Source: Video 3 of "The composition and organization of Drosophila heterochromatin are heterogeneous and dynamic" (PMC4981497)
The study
The authors looked for proteins that bind or regulate Heterochromatin Protein 1a (HP1a), using HP1a purification with mass spectrometry and a genome-wide RNAi screen. They then tagged selected proteins and imaged them in cultured Drosophila cells.

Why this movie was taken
It is one of a set of live recordings following single tagged proteins relative to HP1a through the cell cycle. Here the protein is isoform B of ADD1 (ADD1-PB), which came out of the HP1a purification. Cells (S2 line, as far as the text indicates) carry mCherry-HP1a (red, marks the heterochromatin domain) and GFP-ADD1-PB (green). No drug or depletion is described. Layout: top left HP1a, top right ADD1-PB, bottom left empty, bottom right merge. Deltavision microscope, 60X oil objective; 37 frames, about 20 min apart, over 12 h by the printed clock. Scale bar 5 µm. Mitosis is used to tell G2 (before) from G1 (after).

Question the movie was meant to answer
Where is ADD1-PB relative to HP1a, and does its location or brightness change over the cell cycle?

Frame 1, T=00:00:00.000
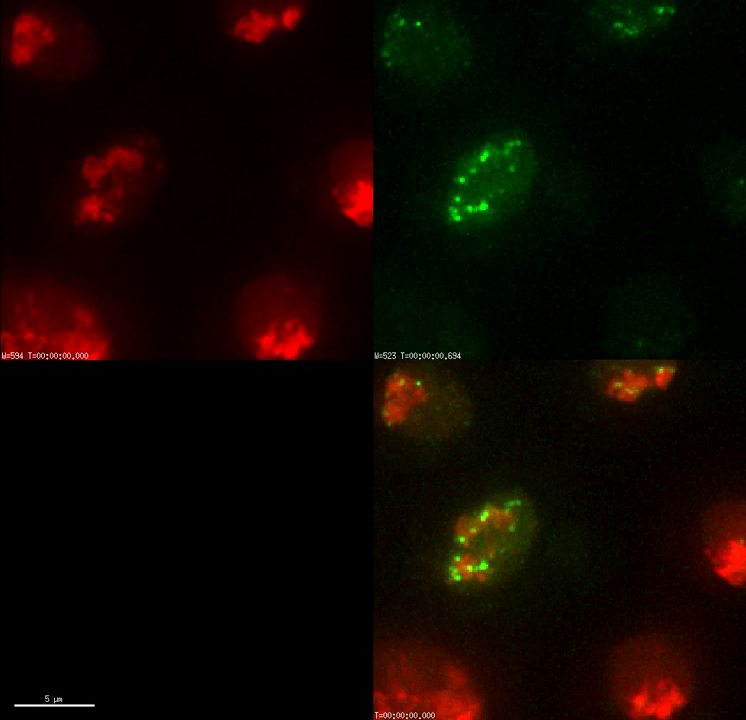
These cultured fly cells package their pericentromeric repeats into heterochromatin, a compact domain built on nucleosomes methylated at H3K9. From other work, HP1a binds that mark through its chromodomain, dimerises through its chromoshadow domain and recruits partner proteins. ADD1 carries an ADD domain, related to the one in mammalian ATRX that reads H3K9me3 when H3K4 is unmethylated, so ADD1-PB could be held there by the histone mark, by HP1a, or by both. Much HP1a normally leaves chromosomes in mitosis and returns afterwards; the recording asks whether ADD1-PB follows it or behaves differently in G2 and G1.

All the nuclei whose outlines can be judged are in interphase: HP1a forms lobed domains, often against one side of the nucleus, over a weaker nucleoplasmic pool, and no condensed chromosomes are evident. In the central cell, ADD1-PB does not fill the HP1a domain evenly. It concentrates in a dozen or more small foci within and along the borders of HP1a-rich chromatin, with a faint diffuse pool, suggesting that it occupies particular subregions, perhaps specific repeats. Expression differs between cells: the central one has strong ADD1-PB and modest HP1a, while the lower ones have abundant HP1a and almost no ADD1-PB, so brightness must be followed within one cell. Its cycle stage cannot be assigned until it divides.

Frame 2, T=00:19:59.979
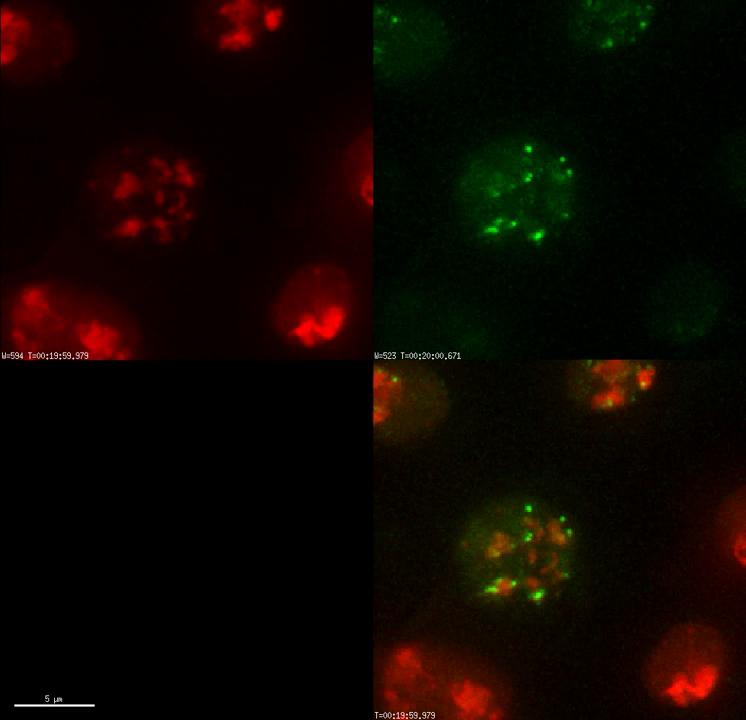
The central cell is breaking up its joined heterochromatin into separate pieces, probably as it enters mitosis. HP1a's large lobes have become about ten smaller clumps and short bars spread through a rounder, wider nucleus. Early chromosome condensation in prophase would do this, by pulling pericentromeric regions clustered in interphase apart onto individual chromosomes. A nucleus that rotated or flattened could look similar, and no aligned chromosomes are visible, so the stage stays provisional until the next frames.

ADD1-PB remains in bright foci, most of them beside or at the edges of the HP1a clumps. At least one lies at the nuclear margin with little HP1a beside it, and several HP1a pieces carry little ADD1-PB. Its local concentration therefore does not simply scale with HP1a density, which favours binding to particular subregions. Neighbouring nuclei keep large interphase-like HP1a domains, so the dispersal is specific to this cell rather than a field-wide effect.

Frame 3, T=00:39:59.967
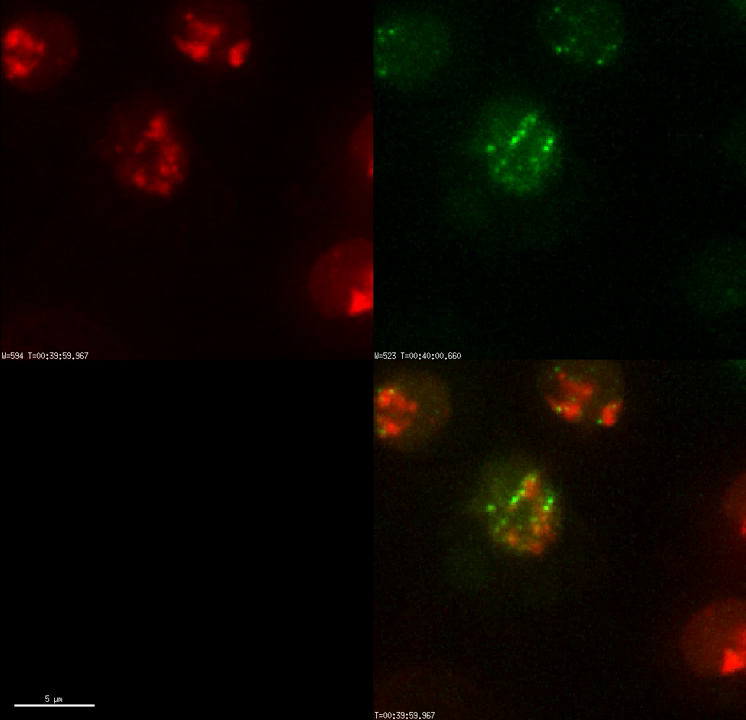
The central cell has not advanced to a recognisable mitotic stage. Its heterochromatin has drawn closer together, with HP1a clumps forming a broken arc around an HP1a-poor interior, possibly the nucleolus, in a nucleus that now looks about 5–6 µm across rather than 7. After 20 minutes, a cell in prophase might be expected to show aligned or separating chromosomes. I see neither, so the earlier prophase reading is weakened: a rotating or reshaping interphase nucleus fits at least as well, though slow prophase remains possible.

ADD1-PB stays on chromatin through this rearrangement. Its foci now include a beaded row along the inner side of the arc and a few at the opposite nuclear edge, while HP1a-rich clumps nearer the bottom carry less. The row may be subregions of one heterochromatin domain, or of one chromosome, viewed side-on. The two upper neighbours, now better in view, also show ADD1-PB foci at HP1a borders, so this pattern is shared by undivided cells.

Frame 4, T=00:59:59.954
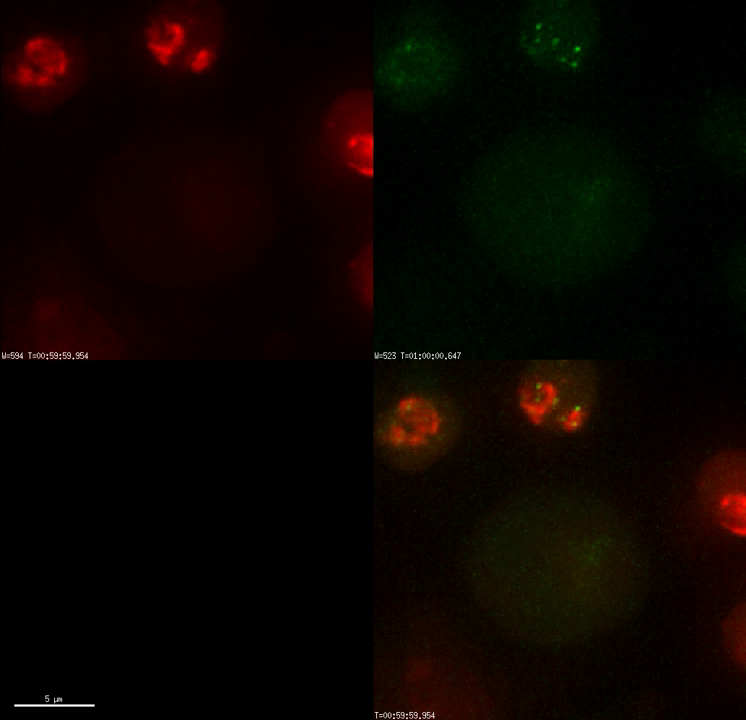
The central cell has most likely entered mitosis: its nuclear compartment is gone, and both proteins are now spread through a rounded cell about 11 µm across. Nuclear envelope breakdown, with release of HP1a and ADD1-PB from chromatin, would do this. From other work, largely on mammalian HP1α, Aurora B phosphorylation of H3S10 weakens HP1 binding to H3K9me, probably together with phosphorylation of HP1 itself (PMC12528258). The ADD1-PB signal summed over the whole cell is close to that of the nucleus at 00:40, so the dimming is mainly dilution from nucleus to cell, not degradation.

Release is not perfectly even for either protein. HP1a keeps a smooth off-centre zone about 5 µm wide, less than twice as bright as the surrounding cytoplasm, and ADD1-PB has a fainter, granular patch in the same place. This is probably the region of the condensed chromosomes or spindle. The patch therefore cannot show that ADD1-PB is retained more than HP1a. The upper neighbours keep crisp HP1a domains, and one keeps bright ADD1-PB foci, which argues against bleaching or a field-wide focus loss.

My doubt about prophase at 40 min now looks too strong: those separated clumps fit late G2 or early prophase, with ADD1-PB still focal.

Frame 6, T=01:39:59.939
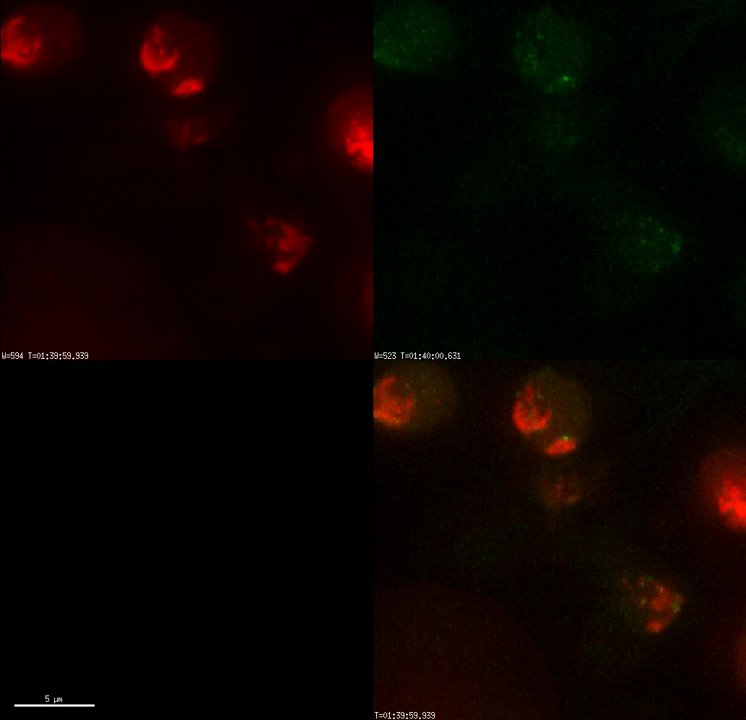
The central cell has divided, and its daughters are rebuilding heterochromatin as they enter early G1. By 01:20 it had elongated, with two granular ADD1-PB patches about 9 µm apart toward its ends, as in late anaphase or telophase. HP1a was distributed differently: it was mostly diffuse, with a faint smooth band running along the axis between the patches as well as over them, perhaps on the spindle. By 01:40 HP1a has reconcentrated into irregular clumps in two small daughter nuclei, probably as mitotic H3S10 phosphorylation is removed and HP1a rebinds H3K9me.

ADD1-PB foci were therefore visible on segregating chromatin before HP1a domains re-formed. This strengthens the reading of the 01:00 patch as partly chromosome-bound protein, though most ADD1-PB was dispersed, and early reloading could add to retention. Some ADD1-PB binding may thus need little HP1a, perhaps through direct histone recognition.

The lower daughter now has small ADD1-PB foci in and beside its HP1a clumps, dimmer than in the mother. Some protein is still in the cytoplasm, so reloading looks incomplete. The undivided upper neighbour lost bright foci too, but its total nuclear ADD1-PB barely changed, so its dimming is probably focus.

An HP1a-rich neighbour is now a large round cell with diffuse HP1a, probably a second cell in mitosis, but it carries too little ADD1-PB to compare.

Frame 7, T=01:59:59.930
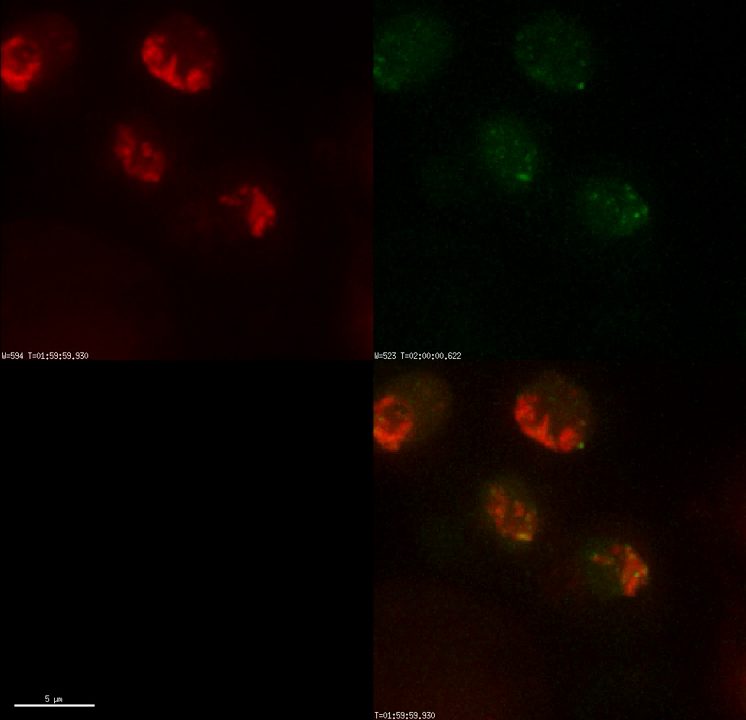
Both daughters are consolidating heterochromatin in early G1, with ADD1-PB returning to foci on and beside it. The lower daughter's HP1a clumps have merged into a larger domain with a short arm, probably as HP1a reloads and neighbouring pericentromeric regions associate. That domain lies on the side away from its sister, as expected if centromere-proximal chromatin led toward the pole in anaphase, though the nucleus may have turned. The upper daughter has a broken ring of clumps around an HP1a-poor interior.

A diffuse ADD1-PB pool now outlines each nucleus beyond its HP1a domain, consistent with re-import. Foci are sharper in both: the upper daughter's brightest overlaps an HP1a clump, while several in the lower lie at HP1a edges. This selective pattern resembles the mother's, so it is restored after division. The dimness at 01:40 was partly temporary, since total nuclear ADD1-PB has risen in both, from reloading and, particularly in the upper daughter, better focus. The two nuclei hold nearly equal amounts, as expected from even inheritance, but together they carry only about half of what was in the dividing cell. The missing part may still be cytoplasmic, out of focus or lost, so a G1 reduction remains possible.

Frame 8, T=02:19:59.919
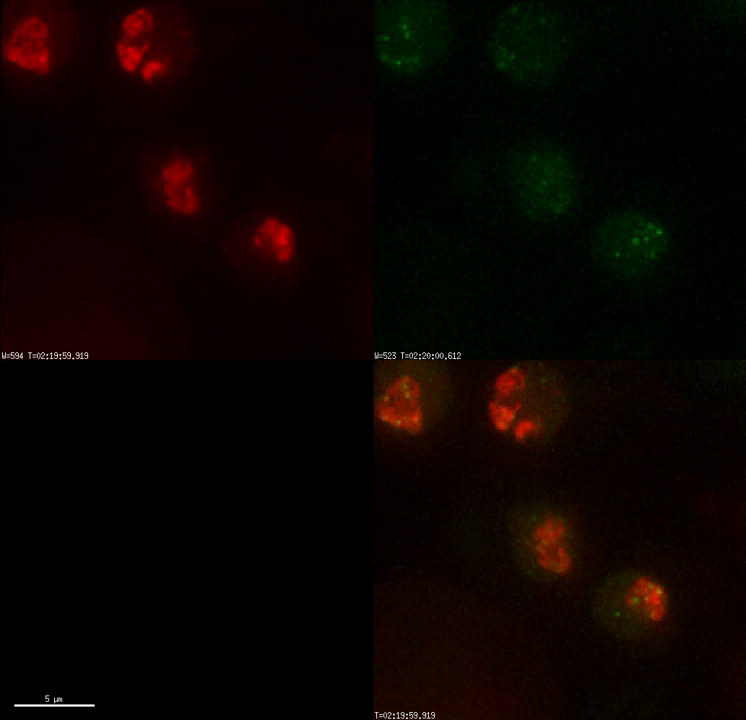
Both daughters are settling into an interphase layout, with pericentromeric regions coalescing while their nuclei expand. The lower daughter's HP1a arm is no longer visible, leaving a compact lobed domain, and the upper daughter's broken ring has become a denser two-lobed mass. Fusion of neighbouring heterochromatin, helped by HP1a bridging, would do this, although a turned nucleus could also hide an arm or a gap. The diffuse ADD1-PB pool outlines slightly larger, rounder nuclei, as expected from continued import and chromatin decondensation. The lower daughter's domain still faces away from its sister, which fits a retained anaphase orientation.

ADD1-PB now differs between the sisters: the lower has about ten foci, mostly on HP1a and one clearly off it, while the upper has lost its bright focus and looks mostly diffuse. Because the sisters are the same cell-cycle age, and one undivided neighbour gained foci as the other lost its brightest, focal depth probably explains much of this. The upper daughter's dimming is therefore not evidence of G1 loss.

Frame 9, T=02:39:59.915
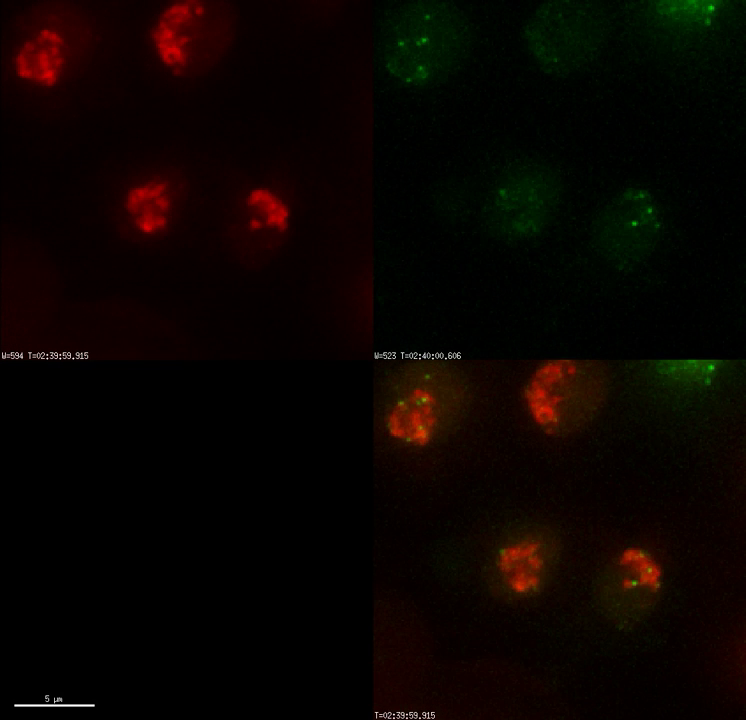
Both daughters stay in early G1 with heterochromatin assembled and ADD1-PB focal, and what changed is mainly how the domain is arranged or viewed. The lower daughter's HP1a now forms an open arc around an HP1a-poor space, so its compact shape at 02:20 was probably partly a viewing angle rather than completed fusion. The upper daughter's domain now sits nearer the middle of its nucleus, and the sisters have shifted position, which fits nuclear turning. An undivided neighbour's three lobes also became one continuous arc, so reshaping on this scale is not specific to G1.

The lower daughter shows fewer ADD1-PB foci, but its brightest lie at the arc's inner tip and within it, again marking subregions. The upper daughter has regained one focus at its HP1a edge, supporting focal depth as a cause of its earlier loss of foci. A bright ADD1-PB cell at the field's edge shows little tagged HP1a, but untagged HP1a could be present.

The HP1a-rich cell that was large and round, with diffuse HP1a, now shows two rounded bodies with a cleft between them, so it is probably dividing.

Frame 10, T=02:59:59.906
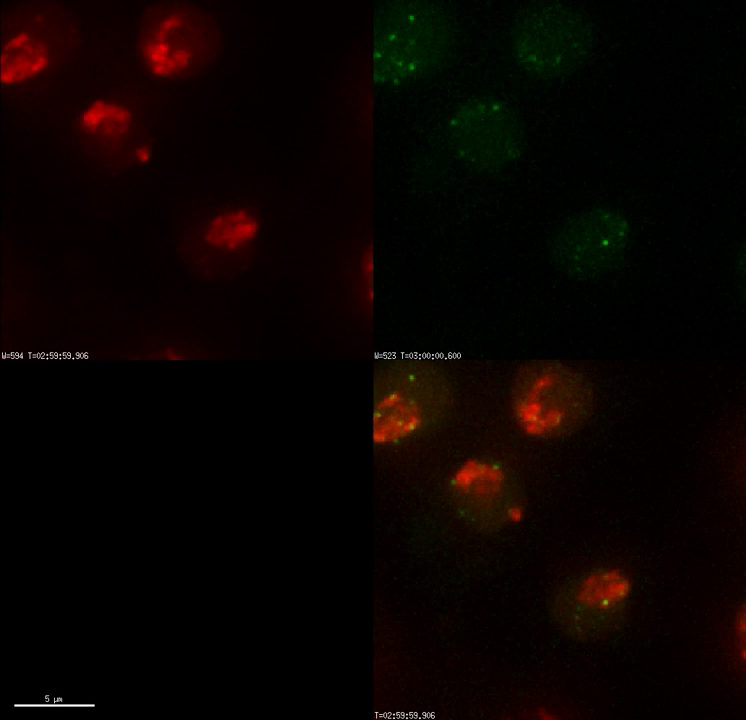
Both daughters remain in early G1, and their cells may be separating further: the nuclei now sit nearly 10 µm apart instead of 7, beyond the small shift shared with the neighbours. Their heterochromatin is assembled but not necessarily a single mass. The upper daughter has a main HP1a domain at the side away from its sister and a separate HP1a clump at the opposite nuclear margin. That clump may be a pericentromeric region that never joined the main domain and has just come into focus; a micronucleus is less certain but possible.

A few sharp ADD1-PB foci are visible again in the upper daughter, the brightest at the domain's outer edges, while the isolated clump carries little, which again supports subregional binding. The total has not recovered, however: nuclear ADD1-PB is slightly below its 02:00 level in both sisters, while nuclear HP1a has risen. Brighter foci therefore do not mean more protein. In the lower daughter, HP1a is a compact oval with one bright ADD1-PB focus at its border. Its domain no longer faces directly away from its sister, so anaphase orientation is not simply retained, as I suggested at 02:20.

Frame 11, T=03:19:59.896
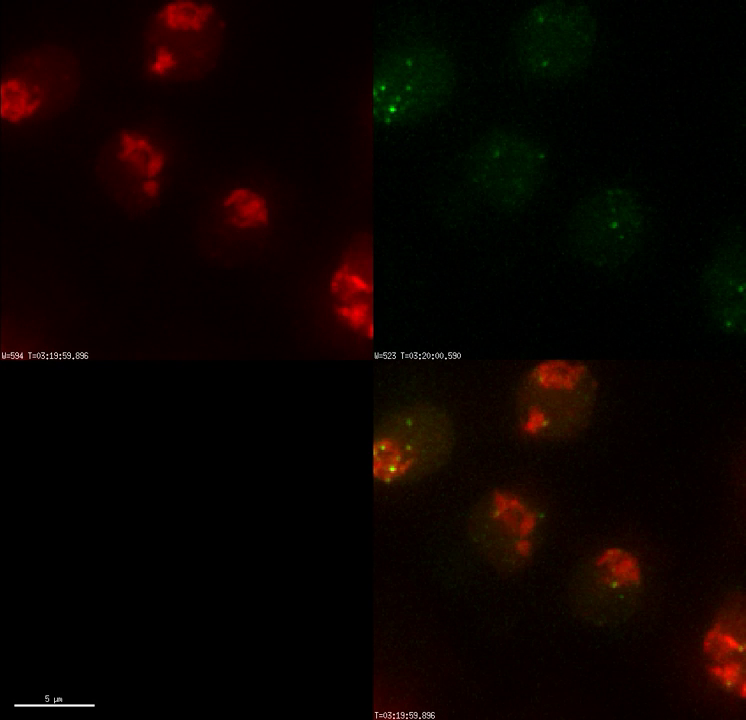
Both daughters remain in G1, and the upper one seems to be gathering its heterochromatin. Its isolated HP1a clump now lies within the nucleus and nearly touches the main domain, which has opened into a curved form beside an HP1a-poor space. This makes a micronucleus unlikely and fits a pericentromeric region joining its neighbours, although nuclear turning could also close the gap in projection. The undivided upper neighbour shows the reverse, its arc now appearing as two separate HP1a masses, so such rearrangement is not a G1 signature.

ADD1-PB remains focal but is declining in both sisters. Their total nuclear signal, diffuse pool included, is now about a quarter below 02:00, while the undivided upper neighbour holds steady. In the lower daughter, the brightest focus persists at the HP1a border, suggesting a stable binding site. The upper daughter has fewer, dimmer foci, one at the domain's edge and one at the nuclear margin, while the clump still carries little. Focus may remove individual foci, but it does not easily explain a parallel fall of the whole pool.

The sister nuclei are again about 7 µm apart, so the separation I inferred at 03:00 was probably transient movement.

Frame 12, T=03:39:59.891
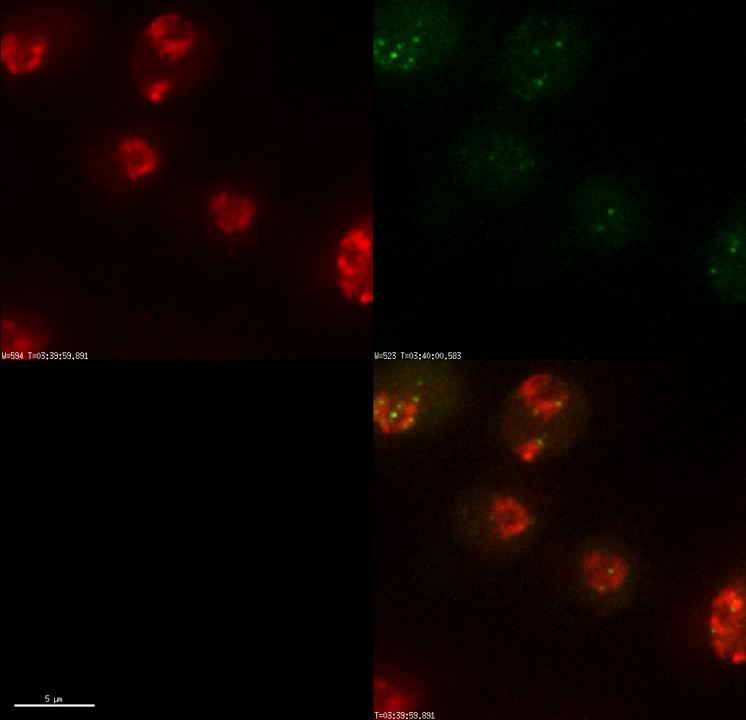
The daughters remain in G1, and the upper one's heterochromatin now looks like a single domain. Its formerly separate HP1a clump is no longer distinguishable from a compact ring around an HP1a-poor centre, continuing the approach seen at 03:20, although the clump could be hidden above or below the ring. The lower daughter's HP1a has moved from one side of its nucleus to near the middle, most simply because the nucleus turned and the domain is now seen more face-on.

That turn would also carry the lower daughter's persistent ADD1-PB focus from the HP1a border to inside the domain's outline, so it need not have changed binding site. The upper daughter has only faint foci, some off HP1a. The undivided upper neighbour still has two HP1a masses, now with more ADD1-PB foci along their edges, so focus number fluctuates without division.

The sisters keep losing ADD1-PB together. Each nucleus now holds about two thirds of its 02:00 signal, and the two remain almost equal, while HP1a is unchanged or higher. The neighbour beside the upper daughter has brightened over the same period, so bleaching is a poor explanation. Lower synthesis, turnover or export in G1 would fit, but the movie does not separate them.

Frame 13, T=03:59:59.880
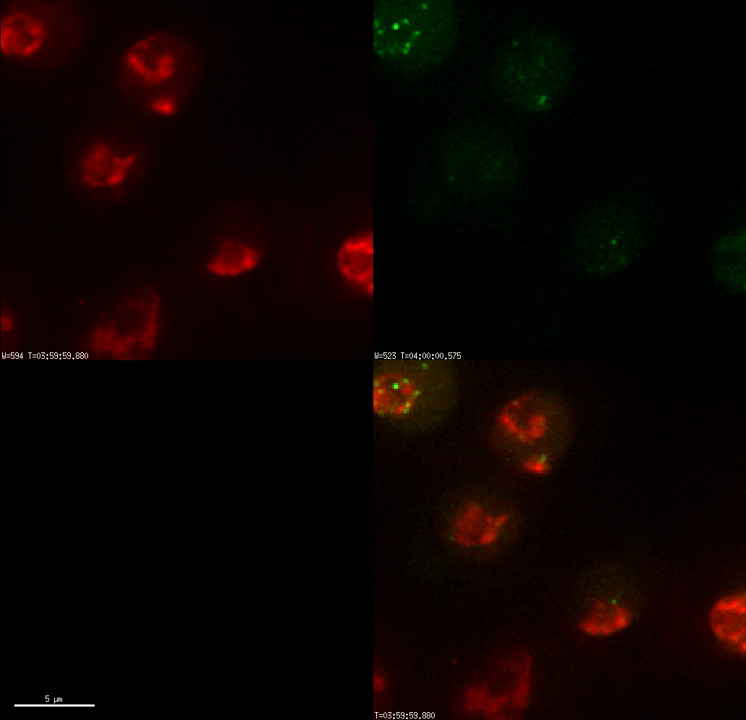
Both daughters remain in G1 with heterochromatin assembled, and the lower one's nucleus has probably turned again. Its HP1a is now a cap at the nuclear side away from its sister, and its bright ADD1-PB focus sits just outside the cap, facing the nucleoplasm. If this is the same focus, its place inside the HP1a outline at 03:40 was overlap in projection, and the binding site is at the domain's border.

The upper daughter's ring has become a lobed mass with a short arm. Its pericentromeric regions therefore stay linked but not fully compacted, although a new viewing angle could expose the arm. ADD1-PB there is mostly diffuse, with one faint focus at the HP1a edge. In the undivided neighbour, ADD1-PB persists beside the separate HP1a clump while the larger mass opens into a C.

Total nuclear ADD1-PB drifts slightly lower in both sisters, still in step. The loss of foci in the upper daughter thus goes with a shrinking pool, not only with a change of view. The sisters are again about 9 µm apart, within their earlier range.

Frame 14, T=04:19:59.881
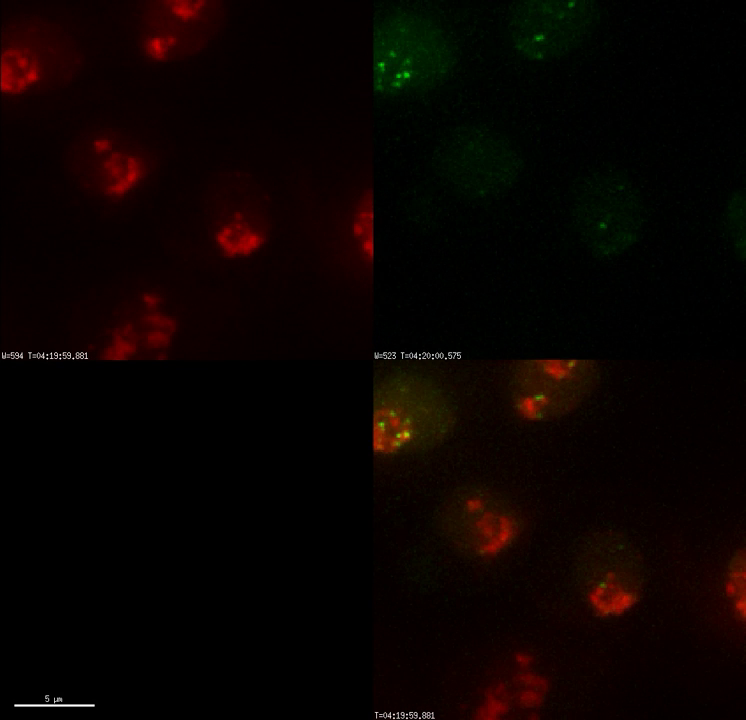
Both daughters remain in G1, and the upper one's heterochromatin is again seen in two parts: a small HP1a clump stands apart from a lobed ring around an HP1a-poor space. It may be the 04:00 arm viewed from another angle, or the clump that earlier seemed to join. Either way, the single domain that appeared at 03:40 was probably overlap or a loose contact, not completed fusion.

ADD1-PB in that nucleus is now almost wholly diffuse, while the lower daughter keeps its brightest focus at the nucleoplasmic edge of its HP1a cap, plus a faint one away from HP1a. The undivided upper neighbour has moved, yet ADD1-PB foci still flank its separate HP1a clump, suggesting a stable site there too.

More than 2.5 h after division, each daughter holds only a little over half its 02:00 ADD1-PB, and the two have fallen side by side. HP1a shows no such fall, and the neighbour in the adjoining corner has brightened. Bleaching or inheritance alone would not give that combination, so a real G1 decline after division is now the best reading, though the depth of each nucleus in the optical section is not controlled.

